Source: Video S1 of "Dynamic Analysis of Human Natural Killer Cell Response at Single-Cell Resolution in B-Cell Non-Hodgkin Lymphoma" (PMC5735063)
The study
The authors enclose human natural killer (NK) cells and B-cell lymphoma cells together in picoliter droplets, held in a microfluidic docking array, and film individual cell pairs to measure how they interact and what becomes of the target cells.

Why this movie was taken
It is an example of the droplet assay with primary human CD56+ NK cells and SUDHL10 lymphoma cells. The SUDHL10 cells were loaded beforehand with Calcein AM (green), a live-cell dye kept inside cells with an intact membrane; the NK cells are unlabeled and seen only in the transmitted-light image. Single panel, green fluorescence overlaid on transmitted light, showing one docked droplet. The assay aims at one NK cell per target, but droplets can hold 0 to 3 cells of each type. Images every 5 min; the printed clock (read as h:min) runs from 00:00 to 01:10. Scale bar 50 µm.

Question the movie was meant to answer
How do the NK and SUDHL10 cells behave towards each other in a droplet, and does the state of the labeled cells change over time?

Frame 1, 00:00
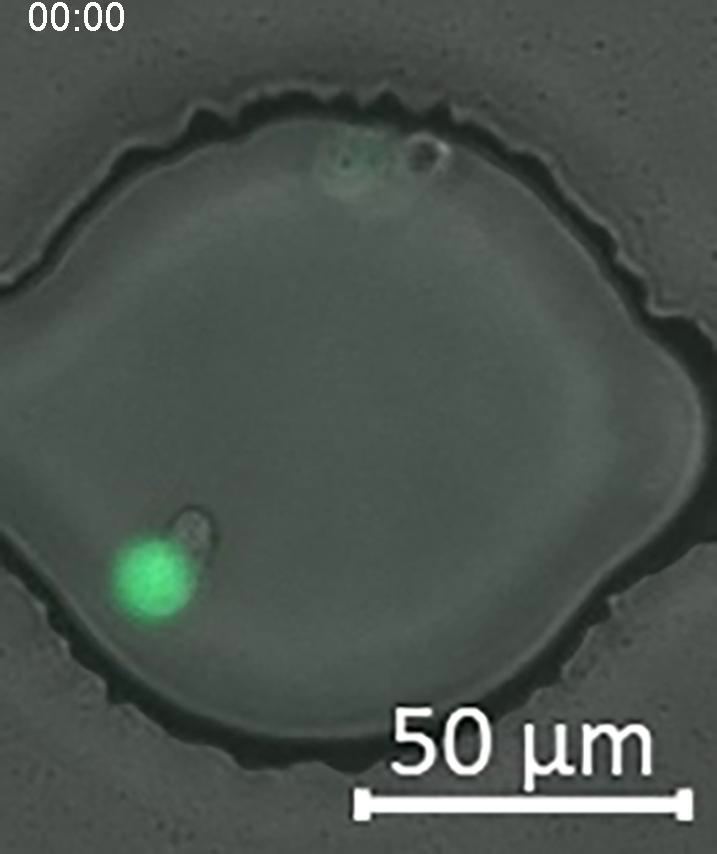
A primary human NK cell and a SUDHL10 lymphoma B cell share a droplet that confines them, so they can meet repeatedly and nothing outside can intervene. From other work, an NK cell that touches a target weighs activating against inhibitory receptor signals, such as those from MHC class I. If activation wins, it tightens the contact into an immune synapse, polarises its lytic granules and releases perforin and granzymes; death-receptor ligands offer a slower route. Calcein reports the outcome: esterases in the living target make the dye fluorescent, and an intact membrane retains it, so a sharp loss would signal membrane failure.

At the start, one SUDHL10 cell, about 13 µm across, is round and strongly calcein-positive, so its membrane is intact. A smaller, unlabelled cell, presumably the NK cell, already lies against it and is elongated along its flank, as a motile or adhering lymphocyte would be. The contact therefore predates the movie, and a single frame cannot show whether it is a synapse or a passing touch.

At the far edge of the droplet, a faintly calcein-positive, granular body may be a second lymphoma cell that has lost most of its dye. Its cause of damage is unknown, and the small round body beside it is unidentified.

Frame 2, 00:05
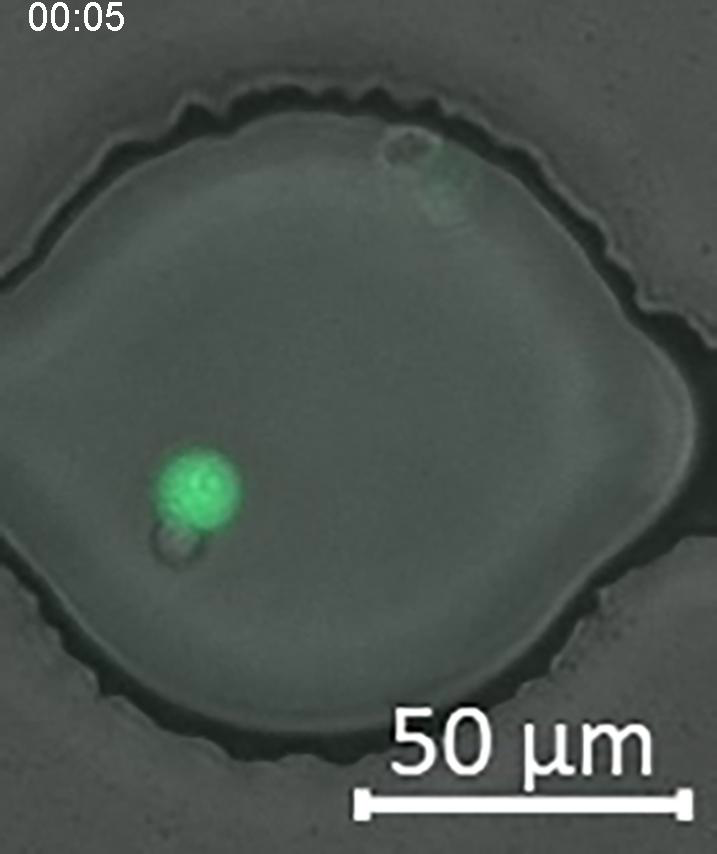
The NK cell and the bright SUDHL10 cell are still paired, but the lymphoma cell has swung about halfway round its partner, moving roughly 14 µm while the NK cell shifted only 2 or 3. Finding them together again after such a move suggests that they adhere, probably through integrins such as LFA-1 binding ICAM-1, though they could have parted and met again between frames. The NK cell may have pulled its target round by crawling, or fluid motion may have turned the pair. The NK cell is now shorter and rounder, with its end against the target, as it might be if it had stopped crawling to engage, but a changed viewing angle could look the same.

The target keeps its calcein and round outline, so its membrane has not failed.

At the far edge, the faint body has likewise changed sides, moving about 16 µm around a small unlabelled neighbour that stays within 1 µm and now looks larger and granular. Both pairs therefore reorient in the same five minutes, and one partner here is probably already damaged, so a shared disturbance of the droplet fluid is a serious alternative to crawling. The neighbour may be a second NK cell, bound to a target already damaged before filming.

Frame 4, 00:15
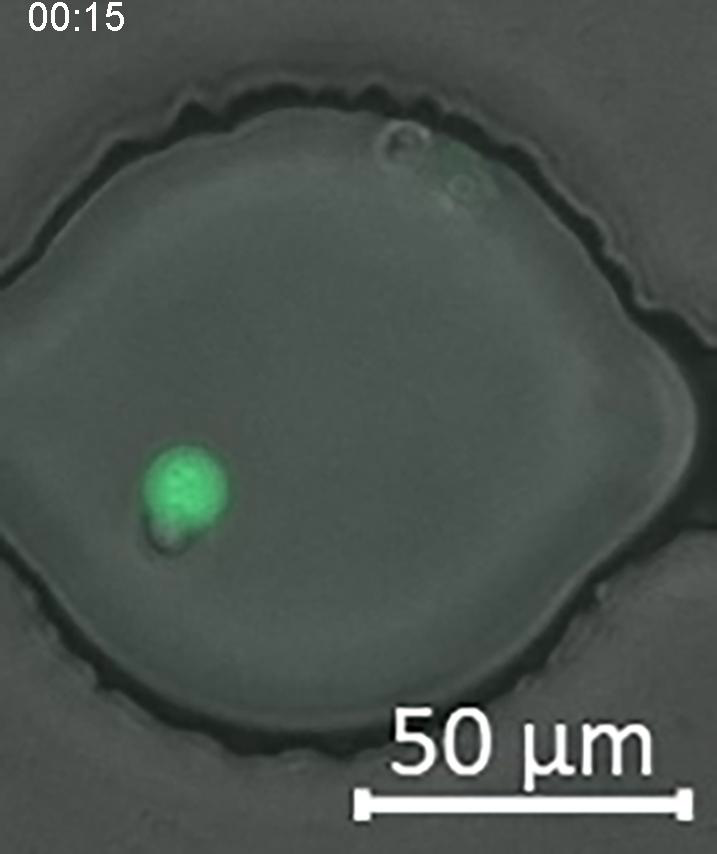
The NK cell holds its contact with the bright SUDHL10 cell through this interval, which makes stable adhesion more likely than a chance touch. It shifts about an eighth of a turn around the target by 00:10 and is back near its earlier position by 00:15, while the target drifts about 3 µm and then 4 µm back. The NK cell may be crawling over the target's surface, or the conjugate may be rocking as a unit. By 00:15 the NK cell lies slightly more tucked against the target, perhaps spreading its contact, though a tilt of the pair would look the same.

The target remains round and keeps its calcein, so its membrane is still intact. That does not rule out a delivered signal: in other NK assays, lysis can lag contact by tens of minutes, and granzyme-driven apoptosis can begin before dye escapes.

At the far edge, the faint body still holds a trace of calcein and now contains a ring-like vesicle, consistent with a deteriorating cell. Its small neighbour remains beside it.

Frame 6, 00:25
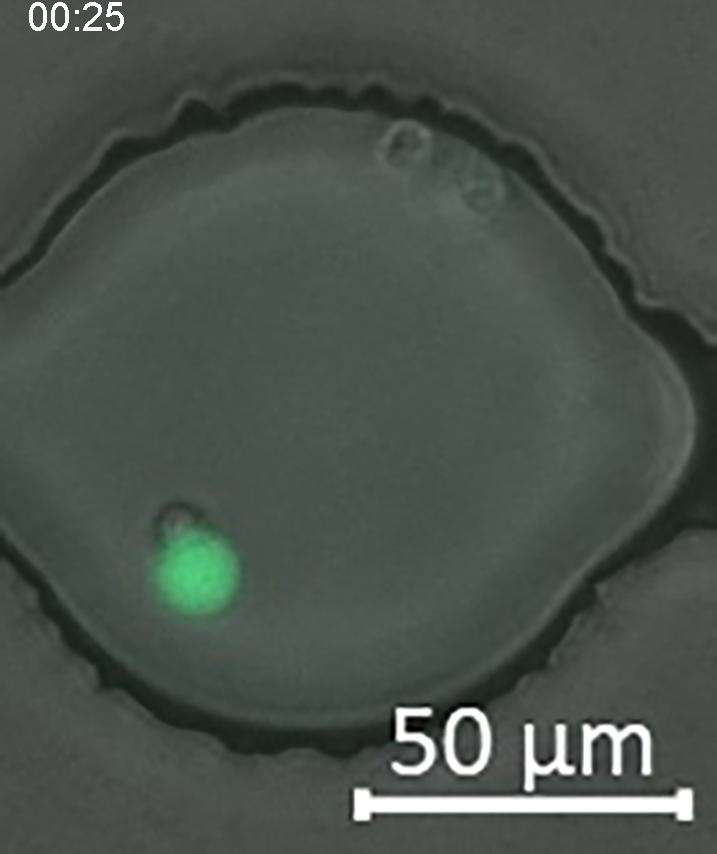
The NK cell stays attached while the lymphoma cell makes another wide swing around it. The target turns by about 35 degrees up to 00:20, then by roughly 100 more by 00:25, moving about 5 and then 11 µm, while the smaller NK cell shifts only about 2 µm. A freely tumbling pair should pivot nearer its larger member, so something may be holding the NK cell while its target moves. It could be gripping the droplet's lower boundary and hauling its target, although a droplet surface probably gives a cell little to hold; flow combined with drift could mimic this. The same pattern at the start favours a durable but mobile attachment.

At 00:20 the NK cell looks rounder and overlaps its target less, before tucking in again, so the closer apposition I noted at 00:15 was probably viewing angle rather than a spreading synapse.

The target remains round and brightly calcein-positive after at least 25 minutes of association, with no sign of membrane failure. At the far edge, the damaged body moves about 6 µm in and then 7 µm back out beside a neighbour that barely shifts. A cell that is probably dead can thus be swung too, so the movement need not come from an active target. Its calcein trace is weaker than at the start.

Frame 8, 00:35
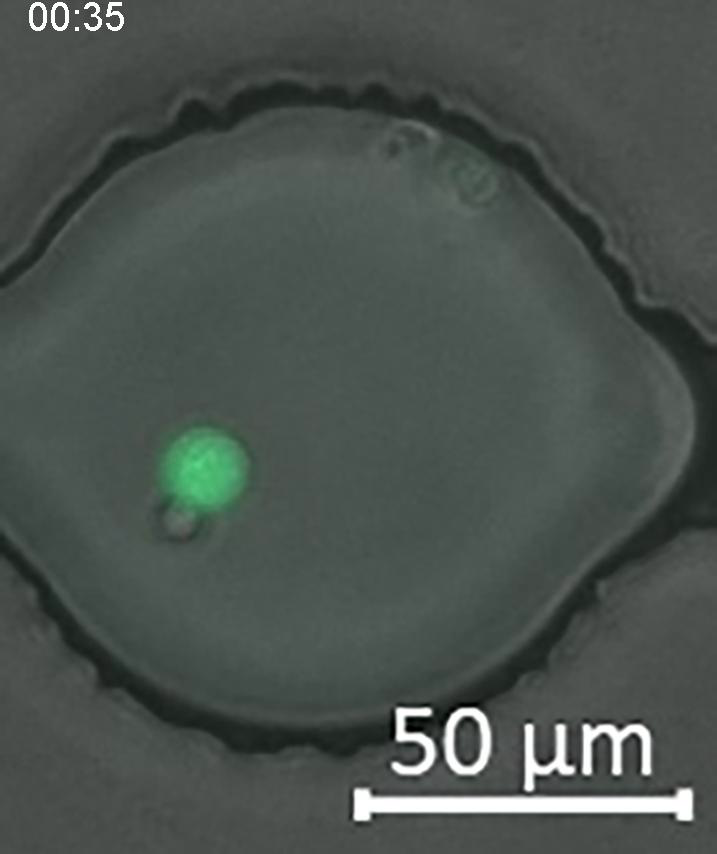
The NK cell acts as a pivot again, and the lymphoma cell swings across to its other side without detaching in any frame. The target moves about 2 µm up to 00:30, then travels about 17 µm by 00:35, roughly 140 degrees around an NK cell that shifts only 1 to 2 µm. During this swing the damaged pair at the far edge hardly moves, so a single flow through the whole droplet is an unlikely cause; a local flow, or an NK cell held in place and reversing its front-rear polarity, could each turn the tethered target. Such a loose hinge does not by itself show a killing synapse.

The target stays round and brightly calcein-positive, so its membrane is still intact after at least 35 minutes of association.

At the far edge, the small neighbour of the damaged body loses its clear round outline by 00:30 and looks irregular at 00:35. It may be spreading, crawling or deteriorating, but focus could contribute. The damaged body still has a faint trace of calcein.

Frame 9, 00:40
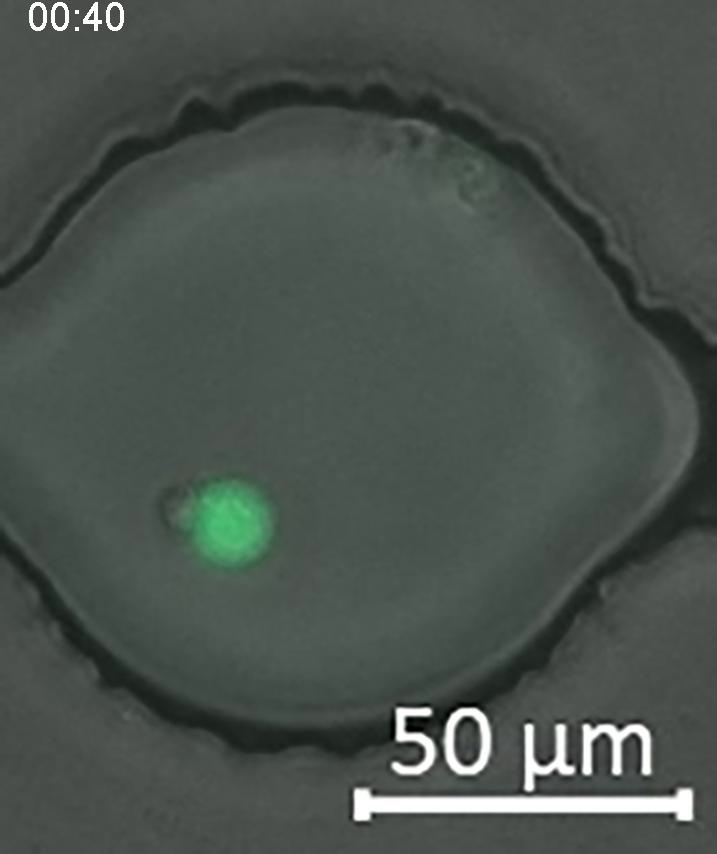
The NK cell keeps its hold while the lymphoma cell swings around it again, roughly 80 degrees in five minutes. The target travels about 9 µm and the NK cell only 1 or 2, so the pivot still lies near the smaller cell, as expected if it grips the droplet boundary, though flow plus drift remains possible. Two wide swings in succession point to a contact that holds against displacement without fixing the pair's orientation. The NK cell's clear round outline gives way to a flatter, less distinct shape along the target's flank; it may be changing shape, but tilt or focus could produce this.

The target stays round and strongly calcein-positive, so 40 minutes of association have not breached its membrane. Its total calcein has slipped by only about 13% since the start, a slow fade that bleaching or ordinary dye loss could explain: calcein leaks slowly from intact cells (PMC4820656), and a related calcein faded in droplets without toxicity (PMC8385055). Inhibition, incomplete activation or a slow death signal all remain possible.

At the far edge, the damaged body's outline is softer, probably through focus. Its calcein trace is about the same as five minutes earlier but less than half that at 00:00, so it has been losing its last dye gradually. Its irregular neighbour remains beside it.

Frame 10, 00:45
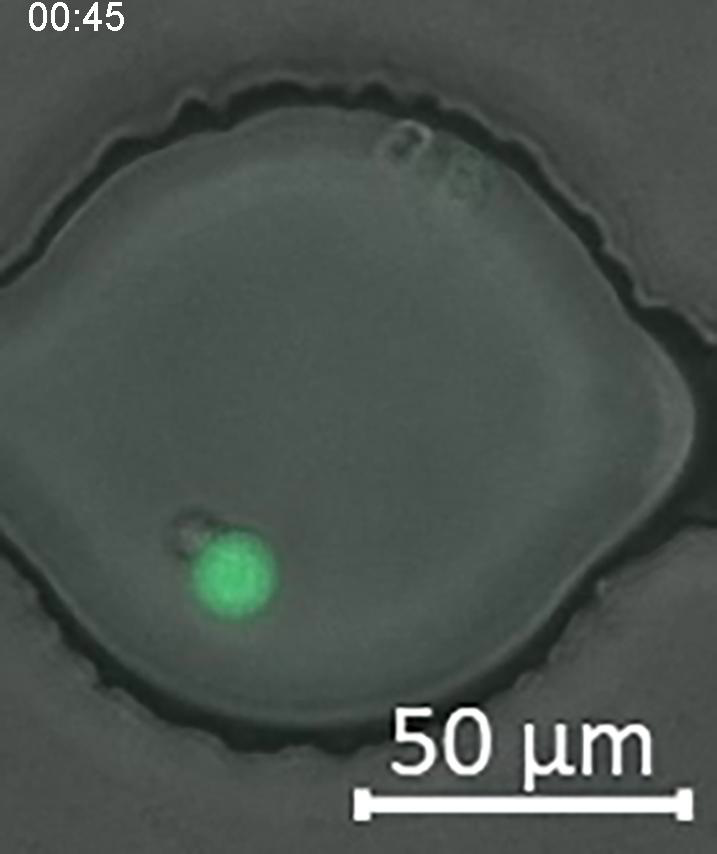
The NK cell and its target now travel together: the lymphoma cell moves about 8 µm and the NK cell about 4 µm in roughly the same direction, while the pair turns only about 25 to 30 degrees. The contact therefore survives being carried as well as swung. The NK cell is less fixed here than during the wide swings, so any grip on the droplet boundary is probably intermittent. It may be crawling with its target in tow, although flow could carry both. It looks broader and less sharply outlined, but the dark edge running from it along the target's flank follows the target's own round outline, and the two cells' centres are slightly farther apart than before. The NK cell is therefore not visibly spreading over its target.

The target stays round and brightly calcein-positive, so its membrane remains intact after at least 45 minutes of association.

At the far edge, the small neighbour shows a clear ring-like outline again, so its earlier irregularity was probably focus or a reversible shape change rather than deterioration. The damaged body remains granular with a trace of calcein.

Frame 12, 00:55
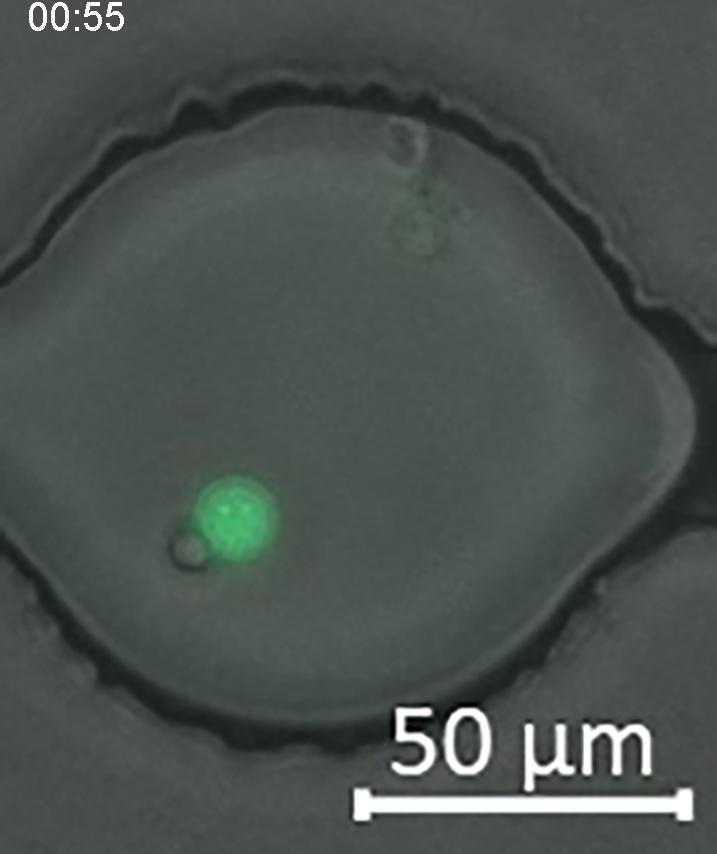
The NK cell again acts as the hinge of the pair. The lymphoma cell drifts about 3 µm up to 00:50, then swings roughly 90 degrees around it by 00:55, travelling about 10 µm while the NK cell moves about 2. The NK cell is compact and sharply round in both frames, which gives no sign of a broad, flattened synapse.

The target remains round and brightly calcein-positive. Small bright spots inside it could be dye-rich compartments or a focus effect; they are not evidence of membrane failure.

At the far edge, the damaged body swings about 9 µm around its nearly stationary neighbour by 00:50, then moves little. Their spacing widens, and a few dark granules lie in the gap on the body's side, at 00:50 as well as 00:55. They are probably debris or blebs shed by the damaged cell, and no tether between the two is resolved. The two pairs swing in different intervals here, so one droplet-wide flow is a less likely cause, though local currents remain possible.

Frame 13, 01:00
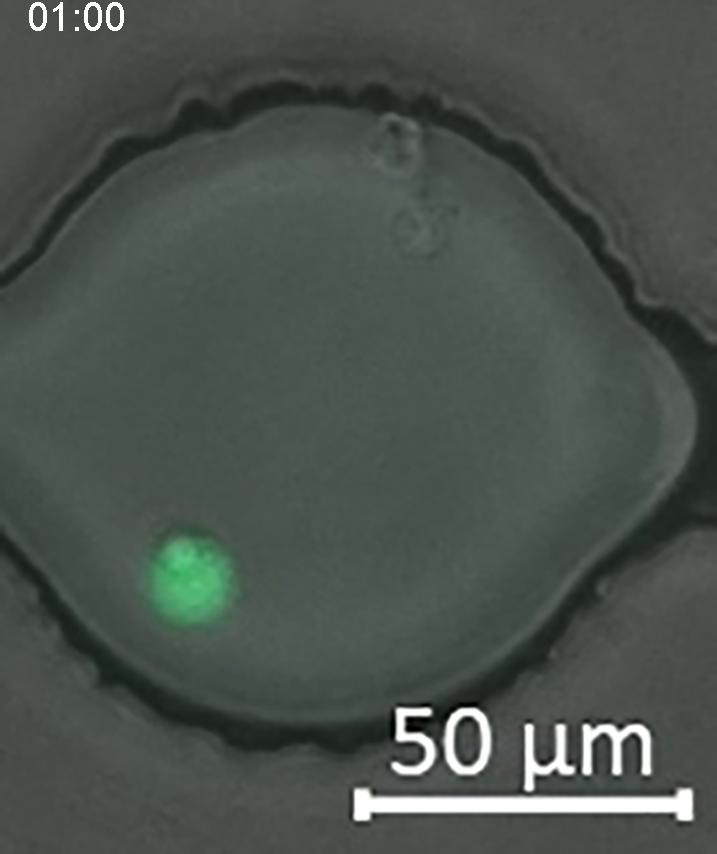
The NK cell appears to hold its place while the lymphoma cell swings over to its other side, so the two now overlap rather than lying side by side. The target travels about 11 µm, but the small round outline and dark rim that probably mark the NK cell lie within 2 µm of their previous position, now inside the target's margin. Their centres are only about 4.6 µm apart, against 7.6 µm before, which suggests that one cell has partly ridden over the other, not that the NK cell has spread or entered its target. This repeats the hinge behaviour; an NK cell held at the droplet boundary would explain it, though flow could supply the push.

The target remains round and brightly calcein-positive after an hour. Its softer edge and mottling fit tilt or focus and do not indicate leakage.

At the far edge, the neighbour stays in place beside the damaged body, which barely moves. The dark granules between them keep their position against the body, as debris or blebs belonging to it would.

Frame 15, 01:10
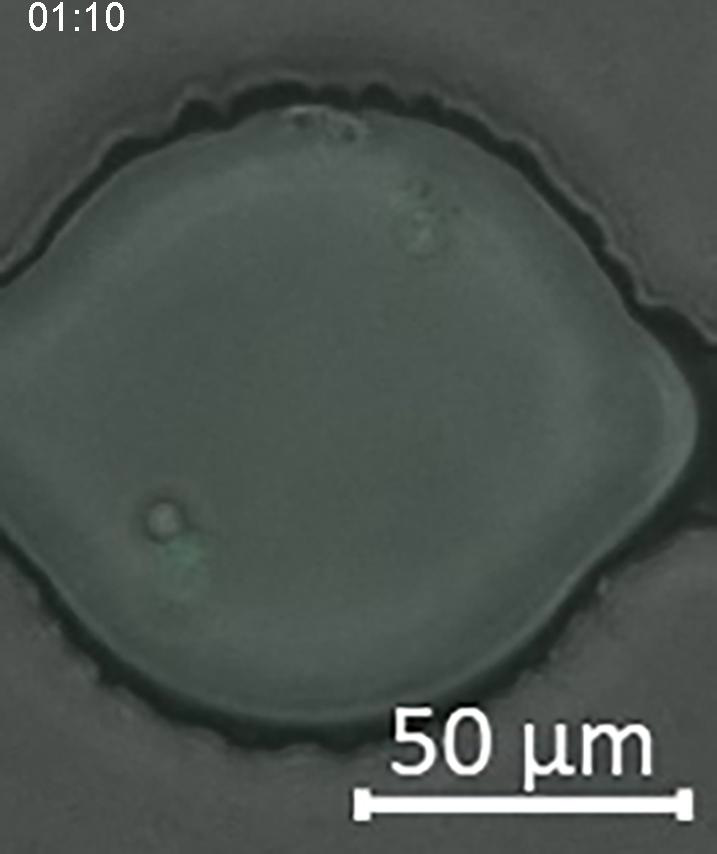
The SUDHL10 cell's membrane fails after at least 65 minutes of association with the NK cell. By 01:05 the NK cell has moved about 4 µm, out of its overlap with the target to the target's margin, while the target itself shifts less than 2 µm and is still round and brightly calcein-positive. By 01:10 only a faint, irregular ghost is left, with about 4% of the calcein it held five minutes earlier. In the preceding 65 minutes the signal had fallen only about 18%, so bleaching or slow leakage cannot explain the loss; the membrane ruptured or became freely permeable. The droplet fluid brightens slightly while its surroundings do not, as released calcein would make it.

The NK cell, compact and round, remains beside the remnant, so a delayed lytic hit by perforin and granzymes is the likeliest cause. Rapid membrane breakdown at the end of apoptosis, or coincidental death, remains possible; no blebbing was seen beforehand, though five-minute sampling could miss it. If the NK cell did kill, inhibition was not sustained.

The remnant resembles the damaged body at the far edge, supporting the idea that the latter was a lymphoma cell that died earlier. Its neighbour lies flattened along the droplet wall by 01:05 and is about 11 µm away along it by 01:10, while the body and its granules stay put. That suggests active crawling by a second NK cell.

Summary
The system pairs an NK cell with its target under confinement: the NK cell integrates activating and inhibitory signals through contact, and calcein retention reports whether the lymphoma cell's membrane holds. At 00:00 a presumed NK cell already touched a bright SUDHL10 cell, and the two were together in every frame. The contact was durable but mobile. The lymphoma cell repeatedly swung around its smaller partner, widely by 00:05, 00:25, 00:35, 00:40, 00:55 and 01:00, and travelled along with it at 00:45. The target stayed round and strongly calcein-positive through 01:05, fading only about 18%, as bleaching or ordinary dye loss could produce, so its membrane was intact. By 01:05 the NK cell had moved from overlapping the target to its margin. Between 01:05 and 01:10 the target lost about 96% of its remaining calcein and became a faint ghost, with the compact NK cell still beside it, while the droplet fluid brightened slightly. Perforin and granzyme killing is the likeliest cause, known from other work but not visible here. A second, damaged body, probably a lymphoma cell that died before filming, lost more than half its calcein trace during the movie. It lay beside a small unlabelled cell that moved away by 01:10.

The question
The movie answers this partly. Behaviour is clear: the presumed NK cell and its SUDHL10 target stay associated from 00:00 to 01:10 while their relative orientation changes repeatedly (compare 00:00, 00:15, 00:40 and 00:55). The change of state is also clear: calcein is retained at 01:05 and almost gone at 01:10, while a remnant persists, so the cell died by membrane failure and did not simply leave the field. The cause is not shown. There is no target-only control or marker of granule release or caspase activity, and contact began before filming. In a microwell assay with other target lines, spontaneous target death was seen in only a few percent of wells, though some targets were already dead at the first image (PMC4820656); this makes coincidence less likely but does not exclude it. The second body was already dim at 00:00, so its death cannot be attributed.

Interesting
First, the NK cell often acts as a hinge, moving about 1 to 3 µm while the larger target swings 9–17 µm. The damaged body swings in the same way, 6–16 µm around a neighbour that stays within 1 µm, so a live target is not needed. The small cell may grip the droplet boundary while tethering its partner. Confidence is low to moderate: both pairs swing together by 00:05 and 00:25, which suggests shared flow, but separately by 00:35 and 00:50, which argues against a single droplet-wide flow. Faster three-dimensional imaging with inert beads, with and without actin or LFA-1 inhibition, would test this.

Second, the target tolerates at least 65 minutes of association before failing within five. The NK cell may have activated late, or an earlier hit may have acted slowly. The delay from the first filmed contact is certain, its cause unknown. Simultaneous calcium, granule and caspase reporters, with perforin or caspase inhibition, would separate these.

Third, the neighbour of the damaged body remains in place until 01:00, flattens by 01:05 and is about 11 µm away by 01:10, in the same five minutes in which the other target lyses. If it is an NK cell, this could be delayed release from a corpse, perhaps freeing it for another target; a response to the lysis or coincidence is equally possible. Confidence is low because its identity is unknown and this is a single event. NK labelling and longer filming would test this.

